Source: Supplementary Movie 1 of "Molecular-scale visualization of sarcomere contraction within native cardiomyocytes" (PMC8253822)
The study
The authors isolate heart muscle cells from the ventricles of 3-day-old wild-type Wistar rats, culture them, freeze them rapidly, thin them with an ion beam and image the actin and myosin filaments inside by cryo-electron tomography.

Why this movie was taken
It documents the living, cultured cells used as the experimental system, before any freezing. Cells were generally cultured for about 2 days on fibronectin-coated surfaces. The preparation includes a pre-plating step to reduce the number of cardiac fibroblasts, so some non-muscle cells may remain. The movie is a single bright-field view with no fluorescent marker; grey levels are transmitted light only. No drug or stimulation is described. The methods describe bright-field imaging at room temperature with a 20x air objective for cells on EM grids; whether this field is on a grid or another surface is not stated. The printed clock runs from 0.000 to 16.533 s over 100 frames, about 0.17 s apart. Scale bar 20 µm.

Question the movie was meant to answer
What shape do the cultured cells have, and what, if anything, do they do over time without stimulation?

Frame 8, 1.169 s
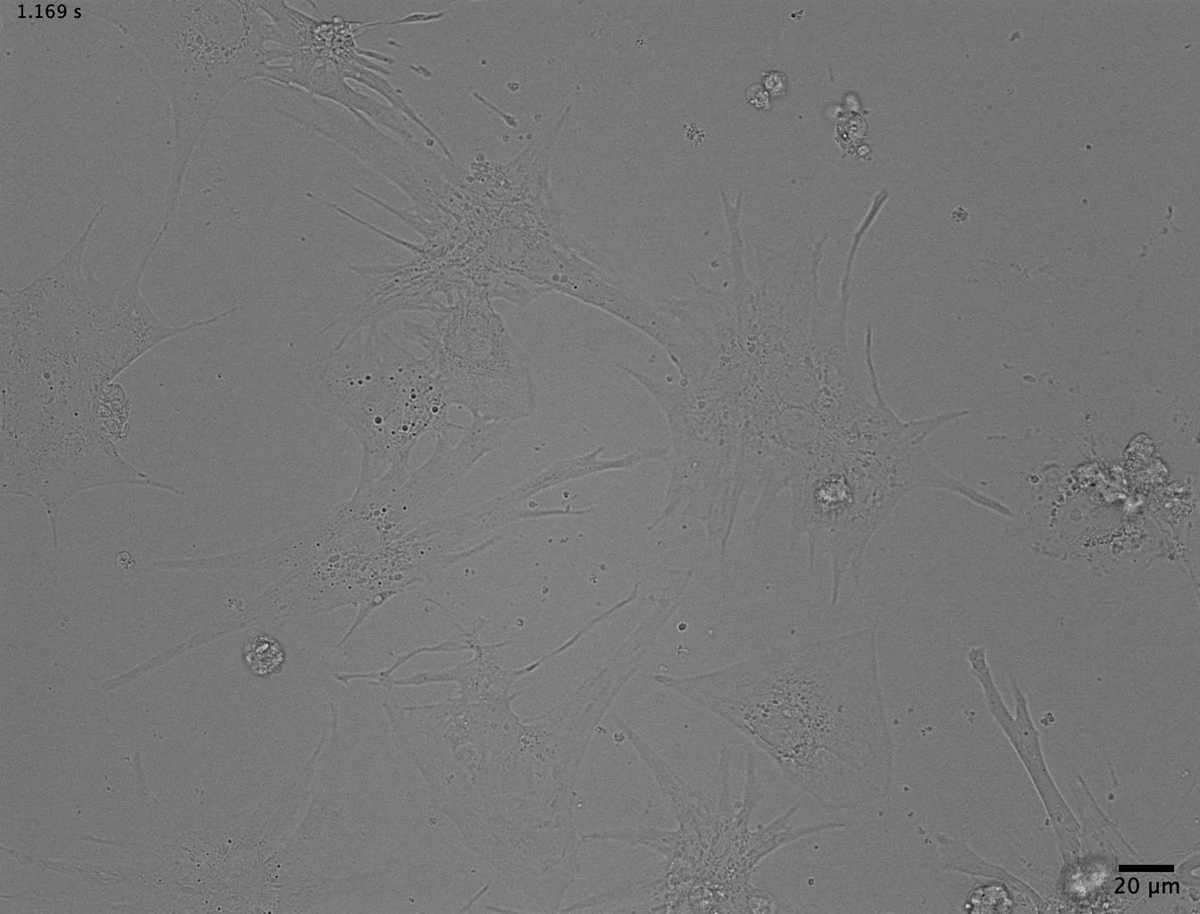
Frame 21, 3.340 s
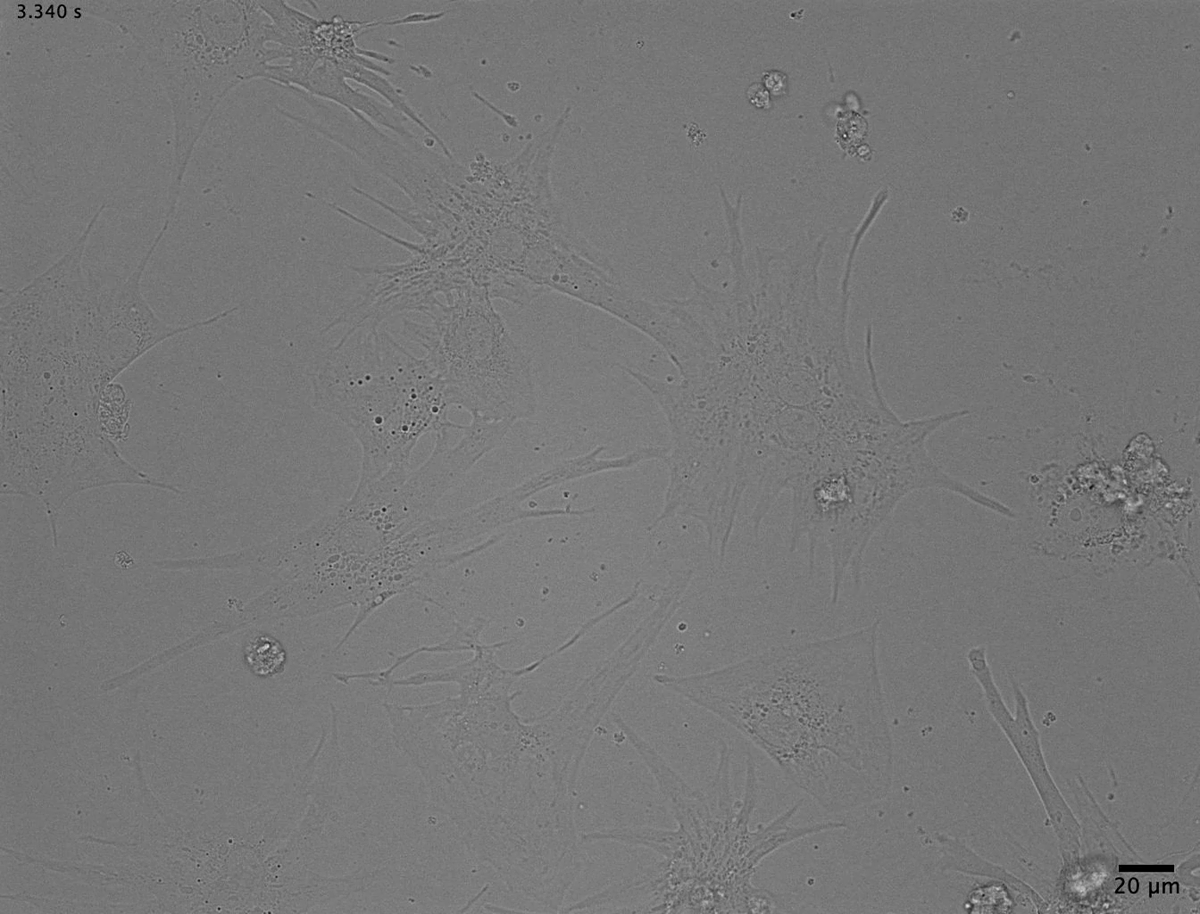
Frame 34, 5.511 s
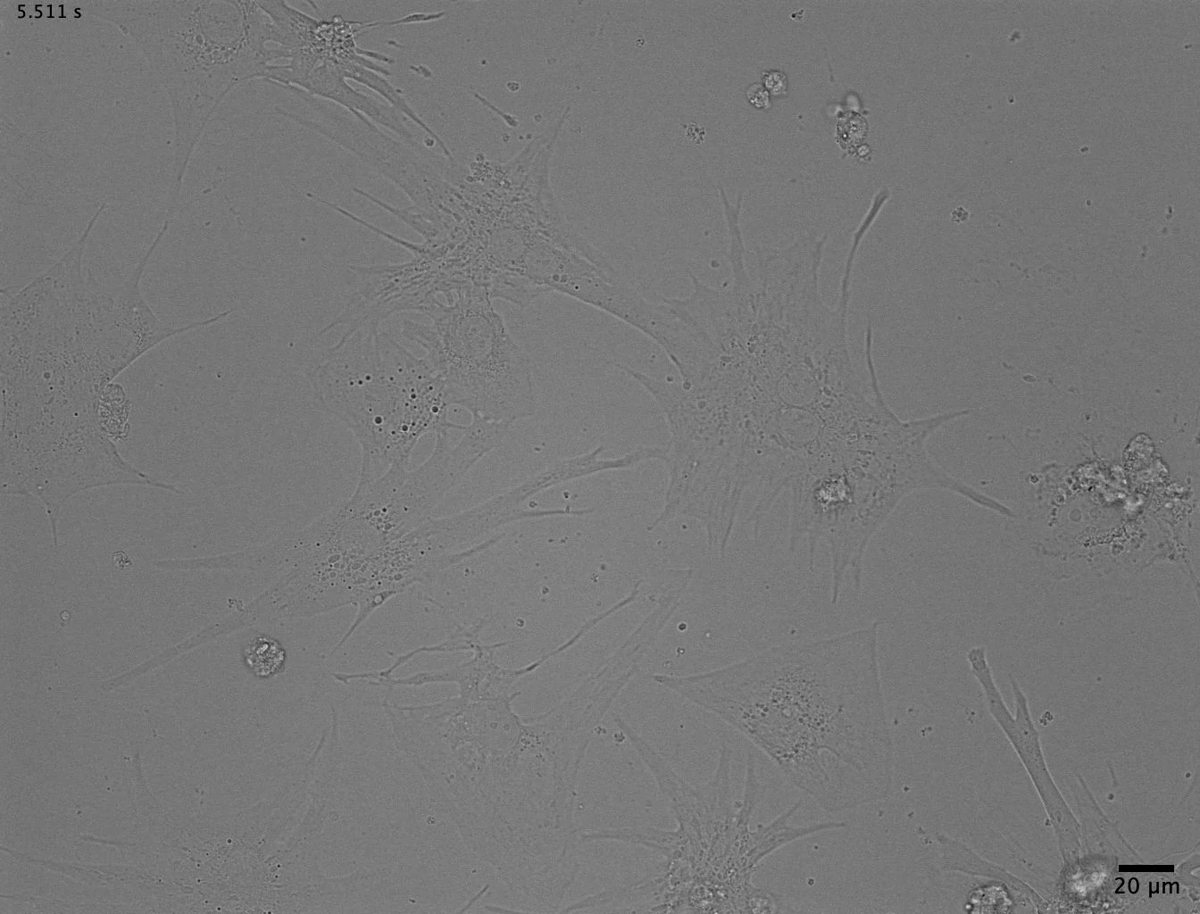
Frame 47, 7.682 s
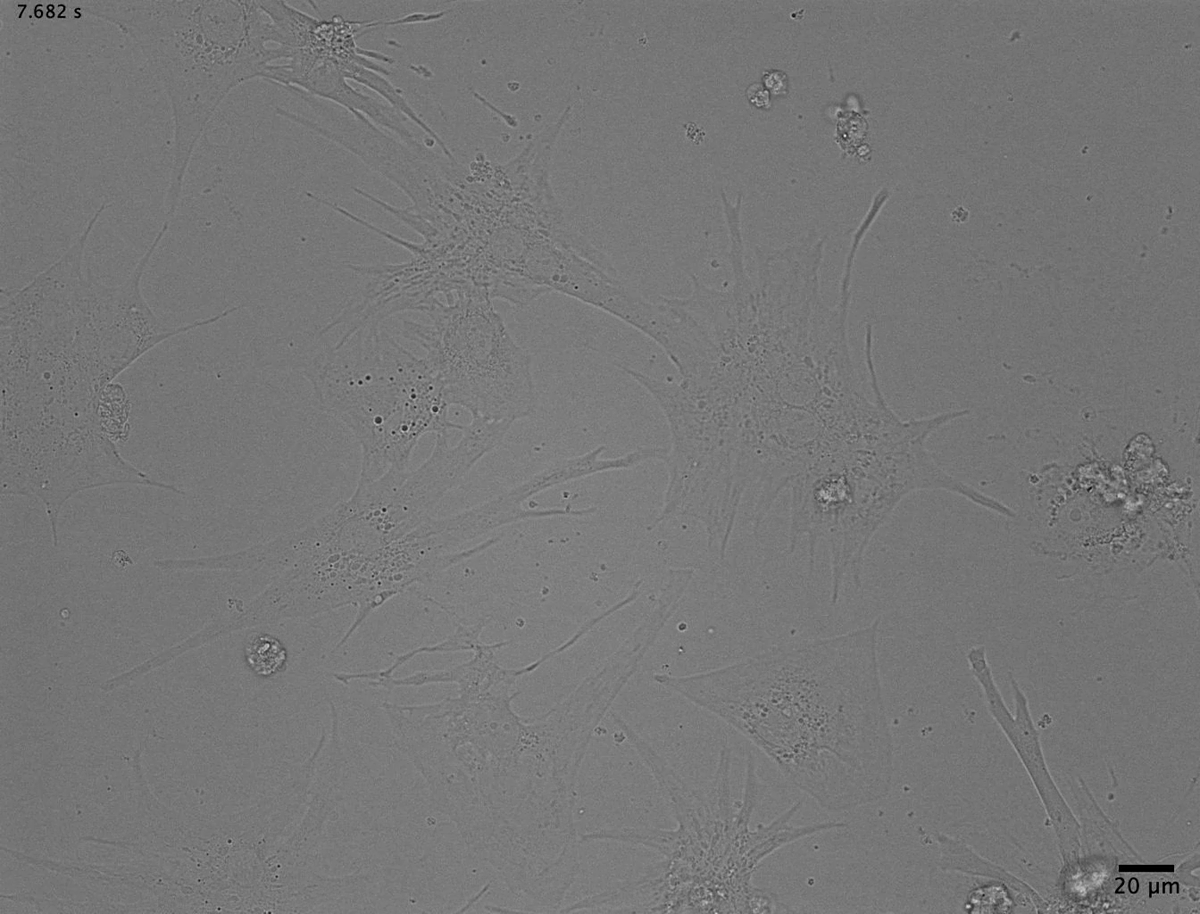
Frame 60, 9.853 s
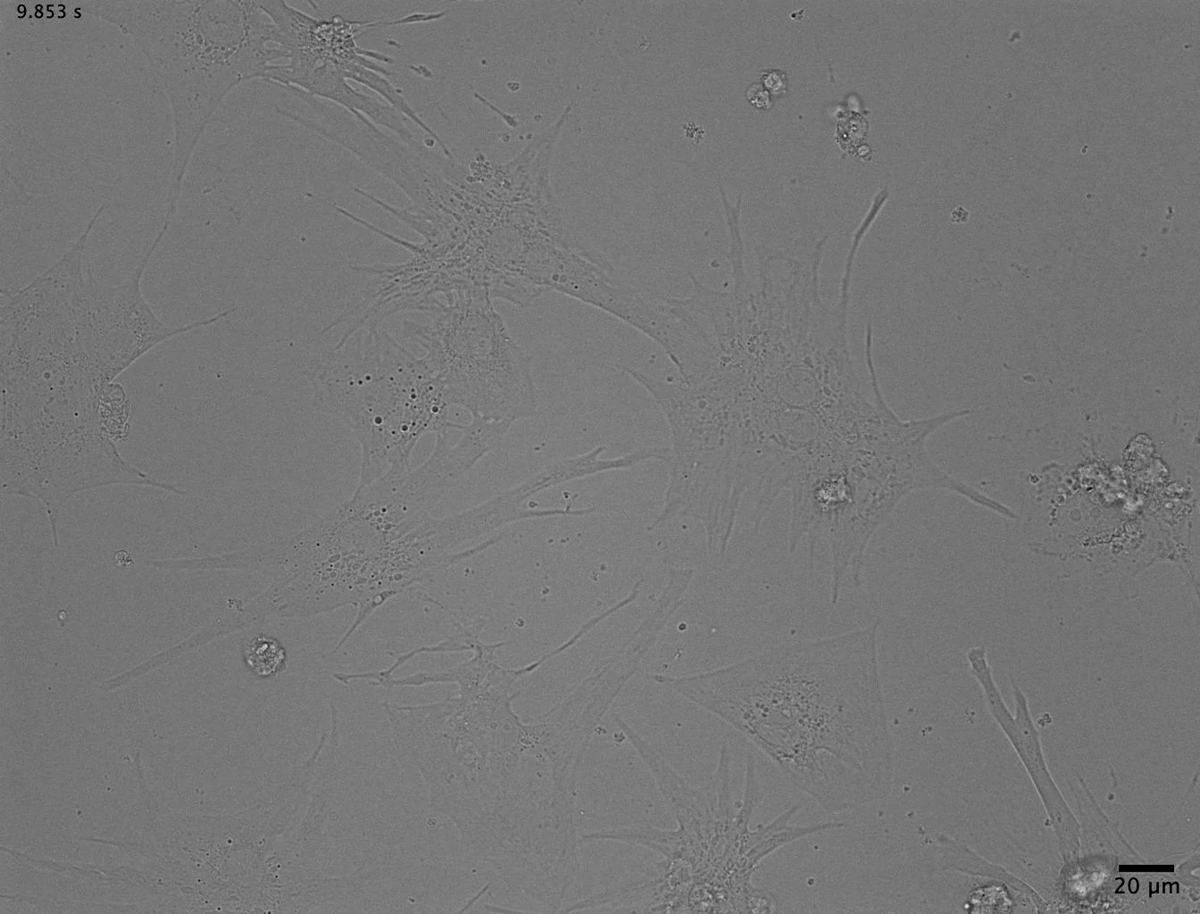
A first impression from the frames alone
The polygonal cell beats once per group beat and stays in a limited range of phases. The notes read these as independent pacemakers. The logged beat times fit that less well than they first appear to. From 1.17 to 15.5 s the polygonal cell beats 11 times (about 1.17, 2.7, 4.3, 5.85, 7.35, 8.68, 9.75, 11.1, 12.36, 13.9, 15.2 s). Each beat pairs with one of 11 group beats, and the two mean periods match at about 1.4 s. The polygonal cell's offset from the nearest group beat runs only from about -0.5 to +0.17 s, so it never fires in roughly half of the cycle. It leads by 0.4-0.5 s at first, slips to slightly late, then leads again without slipping a full cycle. Inference: weak coupling, through a deformable substrate, an unseen thin process or a diffusible signal, could hold the phase loosely. Mechanical coupling of separate heart cells through soft substrates is known from other work. If the cells are on a grid film, which is not stated, pull through the film is conceivable. Chance is still a serious alternative, because two cells with near-equal periods drift apart slowly and 11 beats are few.

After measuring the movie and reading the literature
Matched heartbeat rates, no evidence of coupling
In one 16-second movie, one heart cell paired 11 of its 11 beats with beats of a neighbouring group and kept a loose timing relation, but two independent cells with those rates would look the same in roughly half of cases, and no movement was seen passing from the group to the cell.

Newborn heart cells beat on their own, and touching cells fall into step. The reader saw that one polygonal cell, with no visible contact to the main group, beat once for each group beat and avoided half of the cycle, and suggested weak coupling.

Untested first: no long recording, perturbation or membrane stain exists, and the surface is not stated. With 11 beats, coupling that corrects less than about 30% of the error per beat would usually be missed.

The observation is right for this one cell and group. Of 11 polygonal beats, 11 pair with a group beat; the group has 12 beats in the whole movie. Offsets span -0.50 to +0.20 s and leave 0.51 of the cycle empty, whichever of six group regions or two timing methods is used.

The inference does not follow. Independent trains with these intervals look as phase-limited in about 40-60% of simulations, and 94% fail to slip a full cycle. True coupling is detected: three of three group regions tested give R 0.99, against 0.62 here and a threshold of 0.87. Against this reading, equal mean periods are mildly unlikely by chance (p about 0.08), the cell's interval leans on group phase (p 0.12), and group intervals are slightly longer when the lower-middle cell contracts (p 0.13). None is significant, and the pair was picked after viewing.

A mechanical route finds no support: at group beats the cell body moves a few hundredths of a pixel at most, against 0.71 px at its own. Cell tips are too noisy to judge, and a few marks move slightly with other units. No hole lattice of the paper's grid film stood out in four of five windows; a rigid surface is inferred. Two other well-timed units keep periods of 1.12 and 2.04 s and lock to nothing.

One correction: a faint 6 µm thread joins the cell to a lower-middle cell, which makes only five slow contractions and follows neither side. Whether the thread conducts is untested.

The source paper uses the movie to show spontaneous rhythmic contraction. Its opened figures show no beat timing. Independent rhythms in uncontacted neonatal rat myocytes are known (also), and contact-free synchrony on soft gels is reviewed. Nothing established here is new.

By simulation about 100 beats would settle full independence. Verdict: a real timing pattern, most likely a coincidence of near-equal rates.

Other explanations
1) Weak electrical coupling through thin processes: 0.10. For: the 6 µm thread, and a strand that seems to lead from the lower-middle cell toward the group; the two p 0.12-0.13 leanings above. Against: the lower-middle cell makes only 5 slow contractions (plateau about 0.67 s) and follows neither unit; polygonal intervals with a lower-middle onset do not differ (-0.12 s, p 0.30, 4 against 6). Untested: whether the thread is membrane-continuous; it may be a retraction fibre. 2) Mechanical coupling through substrate: 0.03. For: shown on elastic gels (review). Against: no displacement at group beats in the cell body; of 9 debris marks none moves by more than about 1.5 SE with the group except as noise would give, but SEs are 0.01-0.06 px for most and up to 0.46 px for m4, which is useless. A few of many coefficients for other units exceed 2 SE (m3 and mid2 with the bottom group, ar2 with the polygonal cell, arm end with the bottom group; 0.03-0.16 px), so small local pull near those cells is not ruled out. Cell tips (SE 0.08-0.15 px) are uninformative. No R 2/1 hole lattice (expected about 8 px) stood out in 4 of 5 windows; the fifth holds a process and debris and is broad-band; an added 0.5-grey lattice was detected in the one window tried, so a rigid dish or coverslip is likely, not proven. 3) Diffusible signal: 0.03; two other units in the same medium keep different periods. 4) Imaging artefact: 0.01; units beat at different times on one clock.

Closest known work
Nearest: PMC517946 (opened in part): ventricular myocytes of 1-3-day Wistar rats, two isolated cells beat independently, then synchronise 90 min after contact. Same cell type and uncontacted independence; differs in controlled contact. PMC3123623 (opened in part): two uncontacted cardiomyocytes had independent, uncorrelated rhythms; a fibroblast bridge synchronised them, with losses and recoveries. Its bridged case is the nearest to rival 1. PMC7058634 (opened in part): reviews Tang 2011 and Nitsan 2016, cells about 100 µm apart on elastic gel synchronise without contact; the locking reported there is not seen here. PMC8178324 (opened in part): interval variability of isolated cells and clusters. PMC5797104 and PMC5684290: search abstracts only. Left as new: nothing established; only the unproven chance of a weak relay through a thread.

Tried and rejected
Event-triggered maps: 0 of 12 group beats were isolated from polygonal beats by more than 3 frames, so the analysis failed; replaced by joint regression on five units. Phase-response fits, p 0.12 and 0.64. Relay through the lower-middle cell, p 0.30 and 0.13 with 4 events each. Dependence on group region or timing method: none (12 of 12 agree). Split-half regression: the group signal in the polygonal cell is 0.00 against 0.88 for its own beat. Hole-lattice search.

